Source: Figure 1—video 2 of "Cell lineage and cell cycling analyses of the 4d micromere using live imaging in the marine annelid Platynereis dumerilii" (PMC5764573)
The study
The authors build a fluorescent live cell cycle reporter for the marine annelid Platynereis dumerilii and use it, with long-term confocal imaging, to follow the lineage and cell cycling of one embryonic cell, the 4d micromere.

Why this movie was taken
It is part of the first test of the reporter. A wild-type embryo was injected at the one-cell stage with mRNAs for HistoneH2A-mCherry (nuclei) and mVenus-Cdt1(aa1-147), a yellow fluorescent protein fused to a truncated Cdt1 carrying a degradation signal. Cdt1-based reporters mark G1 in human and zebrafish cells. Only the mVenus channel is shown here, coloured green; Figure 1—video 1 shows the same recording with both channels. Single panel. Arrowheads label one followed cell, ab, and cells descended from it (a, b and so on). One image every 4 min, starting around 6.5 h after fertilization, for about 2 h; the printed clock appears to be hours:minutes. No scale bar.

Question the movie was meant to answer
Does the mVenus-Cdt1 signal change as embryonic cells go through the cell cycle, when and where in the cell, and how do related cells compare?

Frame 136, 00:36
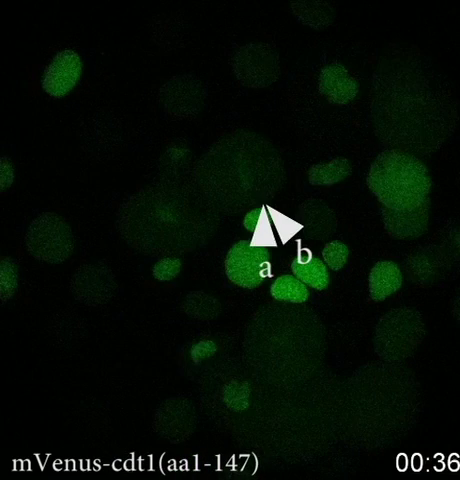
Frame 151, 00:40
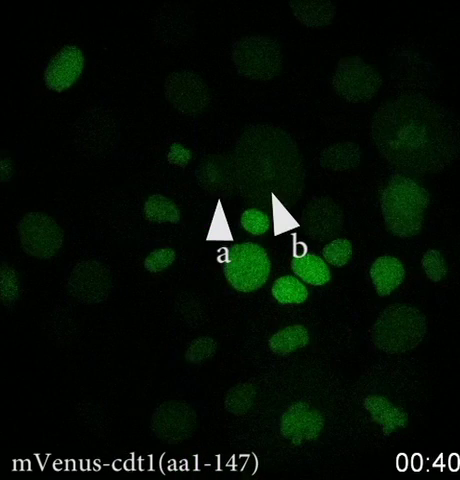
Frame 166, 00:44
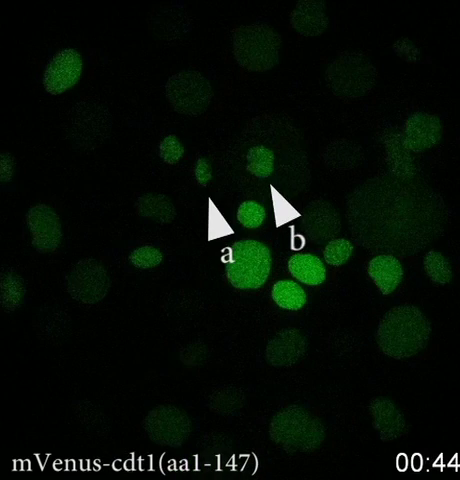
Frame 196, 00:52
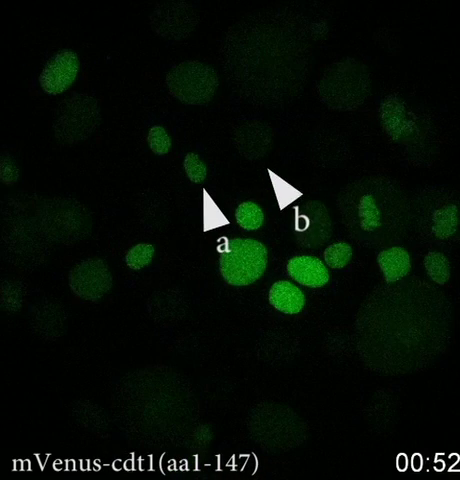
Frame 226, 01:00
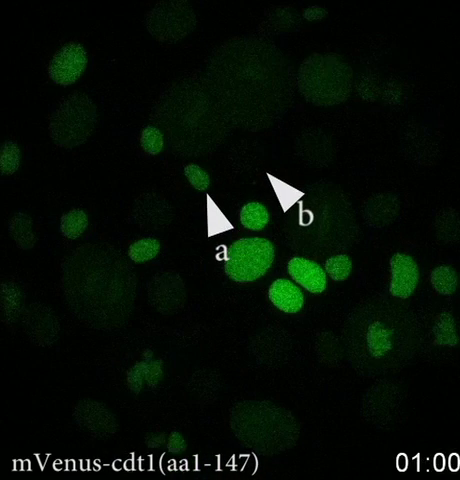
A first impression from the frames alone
Unequal sisters a and b diverge within 8 minutes of nuclear re-formation and end at least one division apart. Frames: both daughters hold reporter at 00:44. The larger, b, loses nearly all of it by 00:52, recovers faintly, enters mitosis by 01:28 and is two cells by 01:36. The smaller, a, keeps a compact labelled nucleus and does not divide by 01:40. Because they share a mother, different mRNA inheritance alone is an unlikely explanation. Inference: a may have gained a long G1 or delayed S-phase entry while b has almost no G1, so G1 may appear lineage by lineage at unequal divisions.

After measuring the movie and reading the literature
Sister cells cycle at different speeds
In a worm embryo, one sister cell (b) clears a cell-cycle reporter within about 8–16 minutes and divides again about 50 minutes after birth, while its smaller sister (a) keeps the reporter and is not seen to divide; the source paper already reports exactly these two cells.

No S-phase marker exists in this recording, so the phase of cell a is inferred, and the wider claim about unequal divisions came out against the reader when counted.

The observation itself, one pair in one embryo, is real. When ab divides, both daughters rebuild a nucleus with mVenus-Cdt1 by 00:44. In the larger, b, mean signal falls 55, 26, 11, 6, 4 over 16 min; in the smaller, a, it climbs from 40 to 56. b's nucleus swells, so I also summed the signal: b loses 57% by 00:52 and 85% by 01:00 while its histone signal doubles. That rules out focus loss and bleaching, but makes 'nearly all by 00:52' too strong. b recovers weakly, is in mitosis at 01:28 and is two cells at 01:36. a is a single interphase nucleus at 01:40.

I then counted other sisters in the same embryo. Of 15 pairs measured for at least 16 min, 7 split like a and b, 7 lose the reporter in both daughters (though two very large nuclei only partly), and 1 keeps it in both. In 6 of the 7 split pairs the keeper has the smaller nucleus. But unequal pairs Q2, Q4 and Q6 do not split, and Q9, nearly equal at birth, does. Unequal size is therefore neither sufficient nor necessary. Pairs were chosen by eye, lineages are unknown, and no pair was tracked in another embryo.

What is seen is that one sister degrades the reporter and divides, and the other does neither for about an hour. That a delays S phase or has stopped cycling is the best inference. It is supported by troch cells, which keep the reporter and take up no EdU. It is weakened by the authors' pulse, in which 51 of 58 replicating nuclei still carried mVenus: a bright nucleus may be replicating. Whether size, fate or inheritance decides is untested.

The paper reports all of this for these cells. Figure 1B follows them frame by frame, and the text gives 'more than an hour' for a, 'about 8 min' for b and division of b at 52 min. It also discusses G1 appearing in leech teloblasts. In C. elegans, related work links sister timing to S-phase length and partly to daughter size. The submitted finding is confirmed but not new; only the small one-embryo count is added.

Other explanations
1. a replicates while bright, degrading the reporter late (about 25%). For: 51 of 58 EdU-positive nuclei are mVenus-positive. Against: b and other clearing cells lose it within about 16 min, while a rises for longer than that. Not excluded.
2. a has left the cycle (G0) rather than having a long G1: not separable in 1 h; included in the best reading.
3. Daughter size alone (about 10%). For: in 6 of 7 split pairs the keeper is the smaller nucleus. Against: Q9 (keeper 777 px, clearing sister 859 px at +16 min, about 440 and 535 px just after birth); P2L keeps it at 917 px; P4S loses it at 790 px; strongly unequal Q2 and Q4 do not split. Nuclear area is also a poor size measure, since nuclei swell as the reporter is lost.
4. Fate or lineage: compatible with all pairs, but no lineage was identified; untested.
5. Bleaching, focus or dilution (under 3%): excluded for b by mCherry doubling and an 85% fall in sum; swelling explains only part of the mean.
6. Unequal mRNA share as sole cause (under 5%): b began with more total reporter (34k v 14k), and it would not explain division timing.

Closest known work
PMC5764573 (source; opened): nearest; same cells, timing and reading. Nothing in the submitted finding is new beyond it; left over is only my 15-pair count.
PMC9641140 (opened by passage): C. elegans FUCCI; sister asynchrony attributed mainly to S-phase length, and long-lasting CDT-1 reporter predicts cycle exit. Same kind of reporter; differs in finding little G1.
PMC7972452 (opened by passage): equalising AB and P1 in C. elegans reduces their asynchrony but inverted embryos retain some, so size is one cause only. Does the proposed test in another animal.
PMC6805352 (opened by passage): Platynereis episphere lineage and cycle lengths, no sister reporter comparison in the passages read.
Bissen and Weisblat 1989: only cited within the source; not opened.

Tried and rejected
My first report said 5 of 5 strongly unequal pairs split; that set was hand-picked. A wider search found unequal pairs that do not split, and one nearly equal pair that does, so that claim is withdrawn. Nuclear area correlates with retention in the first 18 nuclei (Spearman −0.76), but these are sisters from one embryo, and area is partly a consequence of cycling. H2A-mCherry sum as DNA content was dropped: it halves in b at mitosis. Left out of the count: P9 and P10 (one daughter tracked), Q13 (small nucleus held signal 8 min, then the track jumped), Q15 (followed 12 min, large daughter partly under the arrow), Q16 (small daughter mis-segmented under the arrow), Q18 (sisterhood not shown). Several divisions with one daughter outside the view were not assigned.

